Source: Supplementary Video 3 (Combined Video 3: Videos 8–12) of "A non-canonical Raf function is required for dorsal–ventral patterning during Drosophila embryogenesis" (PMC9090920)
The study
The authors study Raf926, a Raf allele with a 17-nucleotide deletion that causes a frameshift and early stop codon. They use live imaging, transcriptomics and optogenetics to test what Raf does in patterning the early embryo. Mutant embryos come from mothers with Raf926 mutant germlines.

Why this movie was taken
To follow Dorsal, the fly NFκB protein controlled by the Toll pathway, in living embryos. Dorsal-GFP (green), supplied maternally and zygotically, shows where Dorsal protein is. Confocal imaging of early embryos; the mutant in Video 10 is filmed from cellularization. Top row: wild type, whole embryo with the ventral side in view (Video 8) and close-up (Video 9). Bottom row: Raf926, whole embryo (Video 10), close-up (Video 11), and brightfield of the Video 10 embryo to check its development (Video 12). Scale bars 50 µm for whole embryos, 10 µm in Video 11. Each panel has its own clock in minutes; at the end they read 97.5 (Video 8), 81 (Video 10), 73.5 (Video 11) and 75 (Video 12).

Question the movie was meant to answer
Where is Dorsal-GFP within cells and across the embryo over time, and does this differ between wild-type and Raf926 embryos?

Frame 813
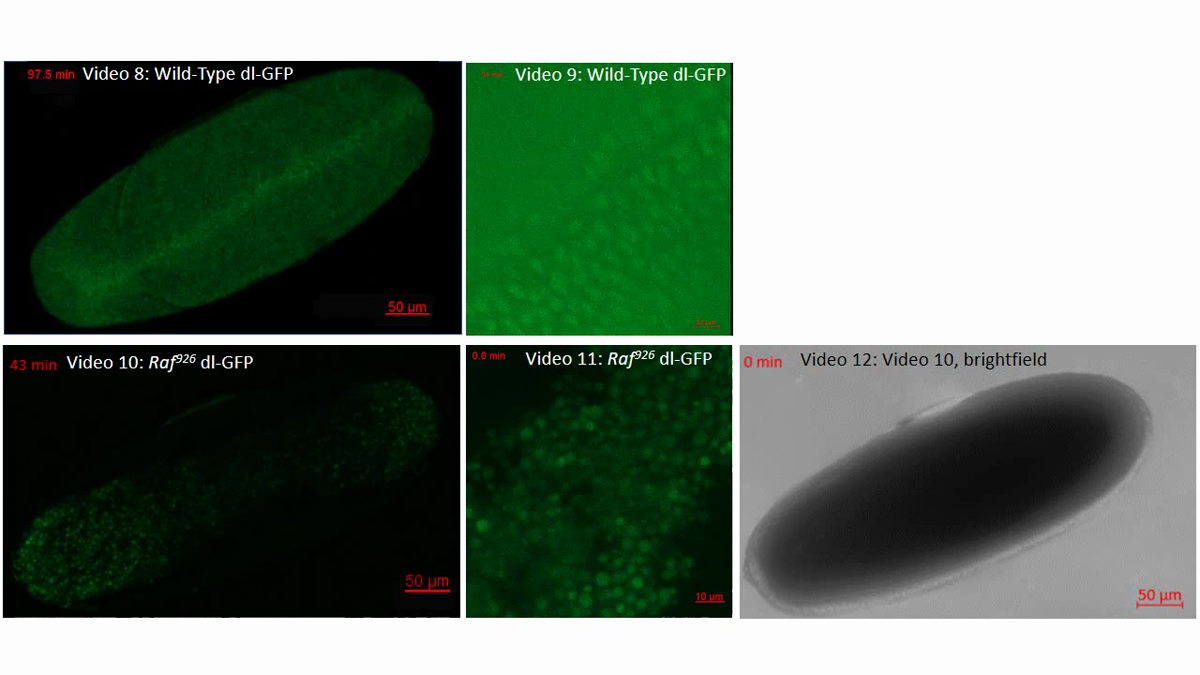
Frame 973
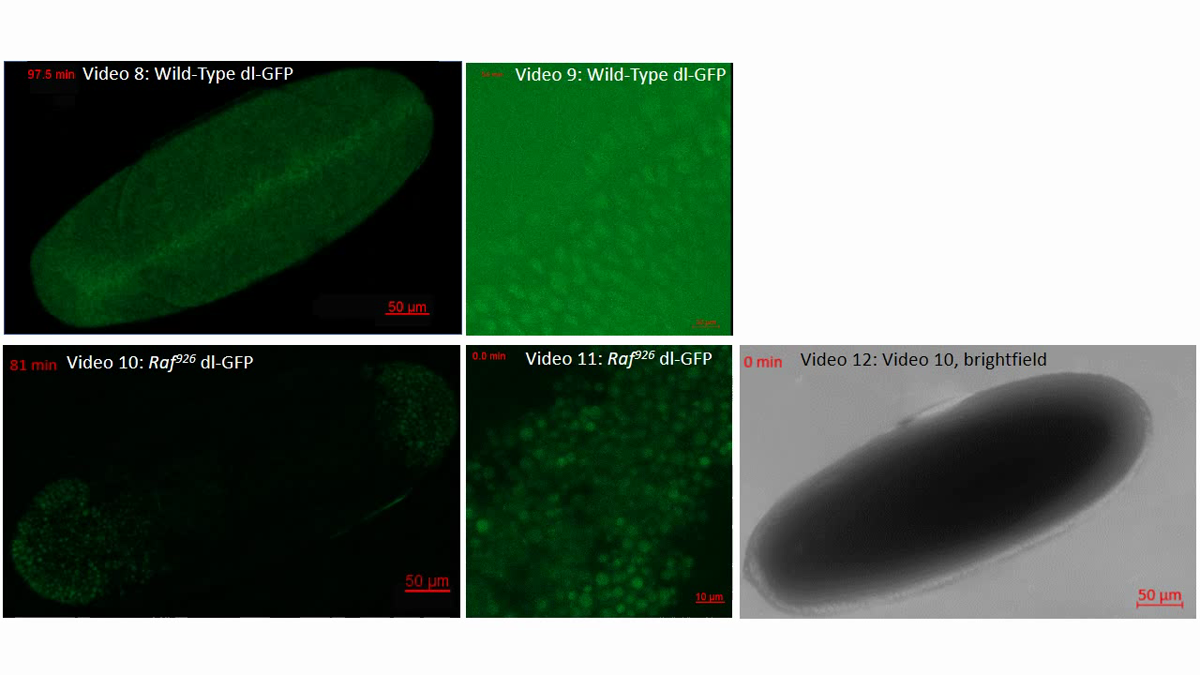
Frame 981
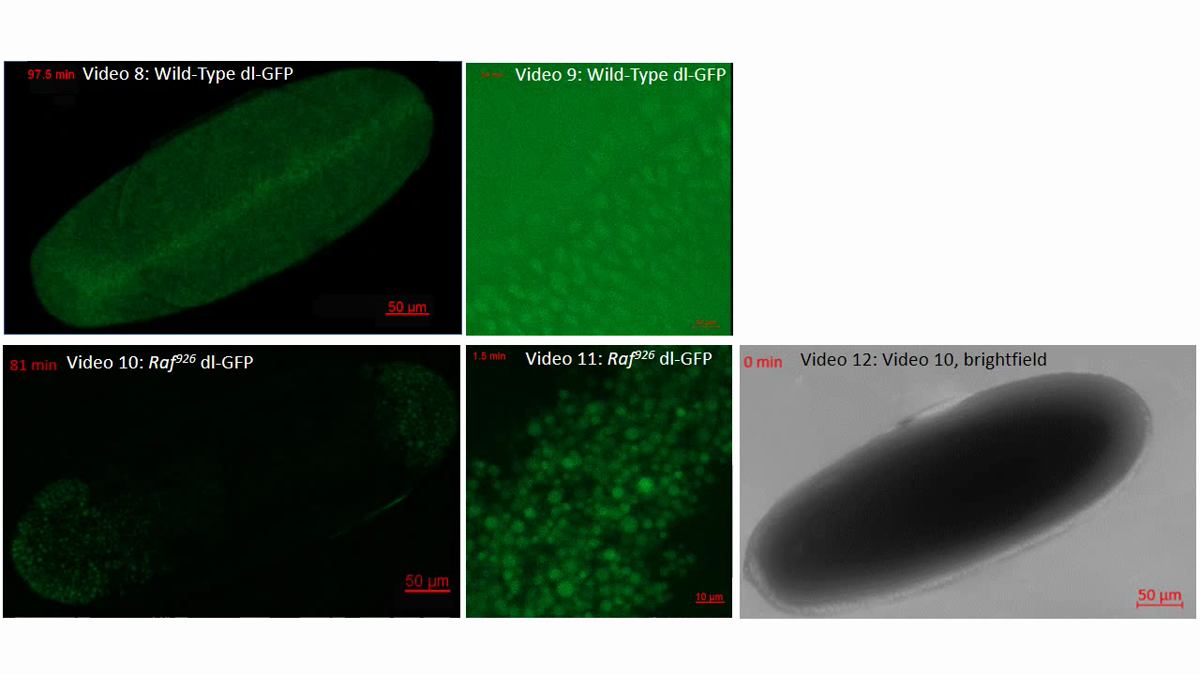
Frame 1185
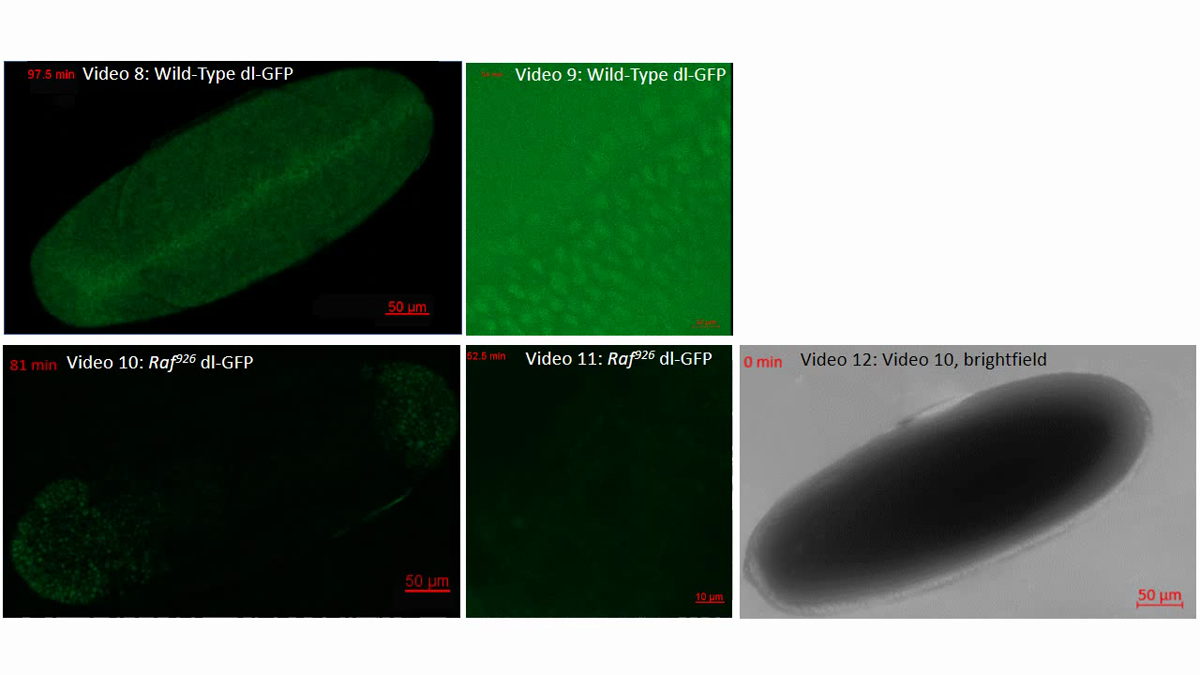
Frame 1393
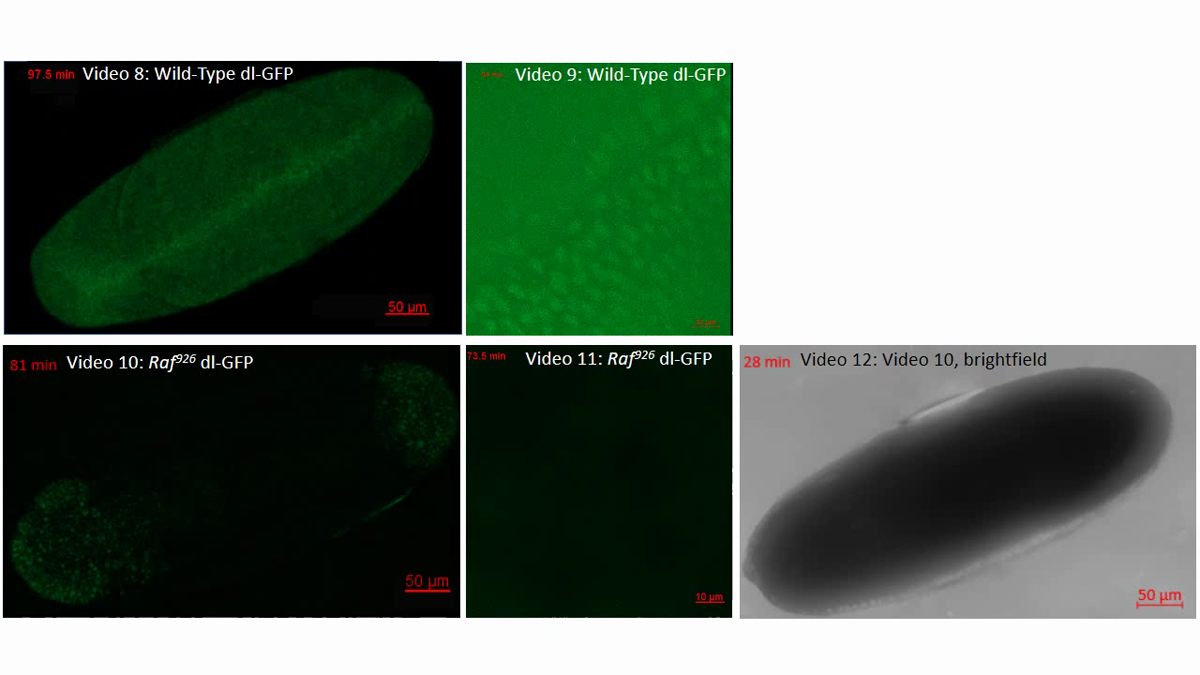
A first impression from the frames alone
No ventral Dorsal domain or midline furrow in the trunk, a defect wider than the classic terminal role of Raf. Seen: no array, band or straight midline furrow in view over 81 min of fluorescence and 75 min of brightfield, while wild type furrows by about 43.5 min on its clock. Established: loss of maternal Torso/Raf signalling is classically known for defects at the poles, with ventral Dorsal patterning in the trunk formed separately by Toll. Inference: if the mutant's ventral side was in view, this allele either reveals a Raf input to Dorsal in the trunk, carries an additional lesion, or the truncated product acts abnormally. A dorsal or lateral view would remove the surprise.

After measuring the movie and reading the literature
Raf mutant lacks belly furrow, as paper reports
Two of two filmed Raf mutant fly embryos show no midline belly furrow, which is the paper's own main claim, but the mutant's green picture looks like glowing yolk rather than embryo cells, so this movie is weak proof of where the Dorsal protein is.

Three tests that would settle the cause were not possible here: genomic rescue of the dorsalization, an independent Raf null, and a mutant Dorsal-GFP film at the cell layer with a nuclear marker.

A fly embryo makes its mesoderm from a ventral strip: Toll signalling sends Dorsal into ventral nuclei, and those cells fold inward. In wild type this is plain: a field of bright nuclei, then two margins closing on a straight slit. The Raf926 embryo shows neither during 81 minutes of fluorescence, and brightfield shows dents and a notch but no midline line. By eye, the furrow is missing in 2 of 2 Raf926 embryos scored and present in 3 of 3 wild-type panels. My numerical band score did not help: it was lower in the mutant (0.09-0.21 against 0.27-0.58) but did not separate furrowed from unfurrowed wild type, and relative amplitude overlapped.

This is the source paper's headline. The abstract reports loss of the furrow, nuclear Dorsal, Twist and Snail, and the text makes the same contrast with the terminal role, using a bicoid nanos torso-like embryo that still furrows.

The reader's caution about the view is fair: the ventral side cannot be identified from the mutant pixels, though the supplement calls it ventral. It does not rescue a normal trunk. Fixed embryos, in surface view and section, show Dorsal out of the nuclei, and cuticle and RNA agree.

A stronger caution is what glows. The close-up shows round bodies of unequal size (diameter CV 0.28-0.33 against 0.19-0.20), the outer 20 um of the trunk is dim (about 6-8 grey levels against 52-80), and granules withdraw to the ends. I infer mostly yolk. Against this, the rind is above background, median sizes are near nuclear, and spacing matches wild type in the last frame measured; plane and gain also differ or are unknown. The authors name yolk autofluorescence for Twist-GFP but, in what I read, not for Dorsal-GFP. The panels are weak evidence that Dorsal sat in cytoplasm; Fig. 4 carries that claim.

Whether Raf is the cause stays open. The phenotype rests mainly on one allele, and the authors concede second-site and dominant effects. Duplication suppression is reported for lethality. RafGOF shows sufficiency, not need. A 2024 review repeats the finding by citation; searches found no independent null test.

Verdict: real, and already the paper's main result.

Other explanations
1. Dorsal or lateral view hides the ventral side. About 15% for Video 10 (legends call it ventral; not verifiable in pixels); about 5% for the phenotype, since the Fig. 4 section, cuticle and RNA do not depend on view.
2. Plane in the yolk, low gain, or little Dorsal-GFP in this embryo. About 75% that it contributes to the missing fluorescent domain; cannot explain the missing furrow in Video 6 or the antibody stain.
3. Second X-linked maternal lesion causing the dorsalization. About 45%. For: older Raf screens reported no link to ventral fate, one allele. Against: some CRISPR embryos look dorsalized by legend (figure not viewed), RafGOF effect. Untested.
4. Abnormal action of truncated Raf. About 10%. Against: overexpression in wild type harmless, mRNA not detected.
5. Terminal defect alone removes the furrow. About 5%; bicoid nanos torso-like furrows (1 of 1).
6. Dead embryo. About 5%; Video 12 keeps changing shape, though late changes could include decline.

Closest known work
PMC9090920 (opened; the source): same claim, same embryos, same main rivals. What is left: only the caution that the mutant Dorsal-GFP image looks like yolk, a remark on image quality, not new biology. PMC11330768 (opened, passages only): 2024 review citing this result as Raf affecting Dorsal localization; no independent data in those passages. PMC12356409 and PMC11741313 (not opened, abstracts): Torso activity restricted to the poles with a broader ERK gradient; no Raf mutant trunk in the openings seen. Seven searches found no independent Raf-null test of Dorsal; that is not proof that none exists.

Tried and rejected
First intensity script included white borders and missed scale bars; its means and saturation fractions were discarded. Edges and bars re-measured; Video 8 and 9 bars stayed undetected, so their scale was set equal to the panel below. Band coherence and amplitude rejected as furrow detectors: coherence does not change between unfurrowed and furrowed wild type, amplitude overlaps between genotypes, and brightfield is dominated by edge shading. Nearest-neighbour CV rejected as a lattice test (0.20-0.25 against 0.23-0.31). Blob diameters are coarse (0.5 um steps). Brightness not read as protein amount.

